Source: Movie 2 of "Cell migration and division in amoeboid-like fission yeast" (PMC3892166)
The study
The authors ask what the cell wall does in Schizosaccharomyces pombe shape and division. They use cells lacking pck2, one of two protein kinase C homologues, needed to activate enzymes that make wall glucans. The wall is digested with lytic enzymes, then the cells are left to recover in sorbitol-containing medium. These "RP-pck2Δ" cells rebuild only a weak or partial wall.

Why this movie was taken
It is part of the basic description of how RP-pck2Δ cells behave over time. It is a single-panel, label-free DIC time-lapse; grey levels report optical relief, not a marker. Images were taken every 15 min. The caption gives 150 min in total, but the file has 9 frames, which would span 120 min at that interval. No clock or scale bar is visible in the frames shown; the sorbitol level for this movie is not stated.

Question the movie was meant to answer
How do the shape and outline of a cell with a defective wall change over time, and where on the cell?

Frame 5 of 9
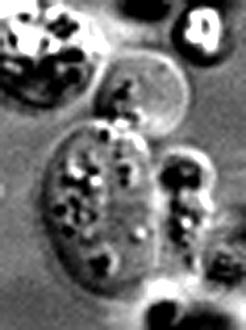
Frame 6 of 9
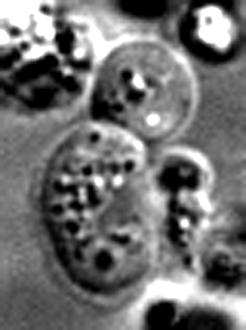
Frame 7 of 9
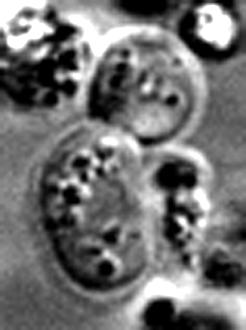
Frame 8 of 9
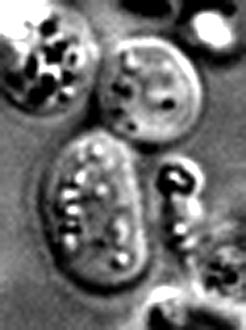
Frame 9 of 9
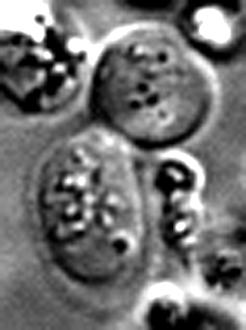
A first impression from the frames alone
The bulge looks increasingly like a separate sphere with no septum visible, and still enlarges. Frames: bright granules bridging the junction in frames 4-5 are gone by frame 6. In frames 8-9 a dark boundary runs under most of the bulge and the body end is a blunt, closed-looking cone. The bulge is nevertheless clearly larger in frame 9 than in frame 8. Known: wall-deficient bacterial L-forms can proliferate by extrusion and scission without the division machinery. Inference: this may be septum-independent separation, and if the neck is closed, the last enlargement would be the bulge's own growth or water uptake. A neck above or below the focal plane is not excluded.

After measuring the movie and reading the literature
A yeast blister rounds off, perhaps still connected
In one weak-walled yeast cell, a blister rounds up with no visible dividing wall while the cell body shrinks by about as much as the blister gains, so whether the two have separated cannot be told, and separation without a dividing wall is already the source paper's main result.

Whether the blister has separated from the cell cannot be settled here: the needed tests, exchange of cytosol and a three-dimensional view of the neck, cannot be run on one label-free focal plane, and everything below concerns one cell.

The cell has a weak, partly rebuilt wall and pushes a round blister from its upper end. Most of the first reader's description holds. Granules lying in the junction in frames 4-5 are gone by frame 6, no septum is visible, and a dark rim lies beneath the blister from frame 7. The rim cannot report on the neck, because its contrast is as weak on some free parts of the blister as against the body. The large jump from frame 8 to 9 is mostly optical: frame 8 has reversed contrast, and static debris changes appearance and size. Frames 7 and 9 are comparable, and between them the blister grew about 19-24% in estimated volume.

The first reader did not mention that the body shrinks, by about 16-28% over the same frames, with loss similar to or larger than the blister's gain. Continued flow through an unresolved neck would do this. I put that at about 60%. Evidence against it is real: between frames 4 and 7 the blister gained more than twice what the body lost, and one frame-9 body fit is loose. Septum-free pinching by frame 9 remains about 35%.

Other movies help only partly. In s7 a clear gap opens and the blister's volume then levels off, 1 of 1 measurable case. Yet its blister also grew while a dark band crossed the contact, so such a band need not mean closure. In s3 the contents keep flowing until the body compartment is empty.

The idea is not new. The paper's central result is division without a septum (Fig. 3A, Movie 6), ring-free separation in 23 of 37 cells (Fig. 4) and division in 11 of 14 cells under latrunculin B (Fig. 5), and it compares this to bacterial L-forms. An L-form review describes the same principle.

The file is not Movie 2: this cell is Fig. 1A, and s3.mov is the Movie 2 cell. The Movie 1 caption instead fits Fig. S2A, so the true interval is uncertain.

Verdict: a fair description, an exaggerated last step of growth, an undetermined neck, and a phenomenon the paper already reports.

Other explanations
1. Neck already pinched without a septum by frame 9, the paper's usual outcome. About 35%. FOR: granules leave the junction, thin line across the contact, cone-shaped end, rim at 120 deg strengthening to -61 in frame 9, paper's 23/37 ring-free separations. AGAINST: no gap, body still shrinking. If pinching came early, late enlargement would be the bulge's own, with the body shrinking separately.
2. Ring-and-septum division at the junction. About 5%. AGAINST: no septum seen, bulge ballooned from a hole. FOR: no ring marker here, and Fig. 4C shows a minority divide conventionally.
These three neck states sum to 100%. Separately, focus explains most of the apparent 8->9 jump, but not the 7->9 growth or the granule loss by frame 6.

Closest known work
PMC3892166 (opened, the source): nearest. Same strain, same cell, same phenomenon, tested with membrane and ring markers and LatB. Left as new: only the volume bookkeeping of this one cell, which is inconclusive.
PMC5390494 (opened at passages): bacterial L-form review; 'extrusion resolution', FtsZ-independent tubulation and scission driven by excess membrane. Same principle; differs in organism and driver, with no extrusion through a wall hole.
PMC4244569 (abstract opening only): L-form blebbing and tubulation across bacteria.
PMC5123018 (abstract opening only): Listeria L-forms with external vesicles transiently linked to the mother, the nearest parallel to rounded lobes still joined.
PMC3240611 (abstract opening only): fission yeast spheroplast recovery by new growth zones; a different outcome.

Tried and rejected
Rim weakness facing the body as evidence of an open neck: dropped, as free sectors are equally weak. Dark-only or bright-only outlines: unstable because polarity flips with focus (bulge, frame 7: 438 versus 889). Hand-sized starts could bias the trend, so identical starts were run; both trends survive but the body trend is weaker. Frame 8 is excluded from growth claims. The s7 mother outline in frames 1-4 follows granules and is not used. Granules in the bulge were not counted (focus). Calling the file simply Movie 1: dropped, because that caption matches Fig. S2A. Literature searches found nothing closer than the source.

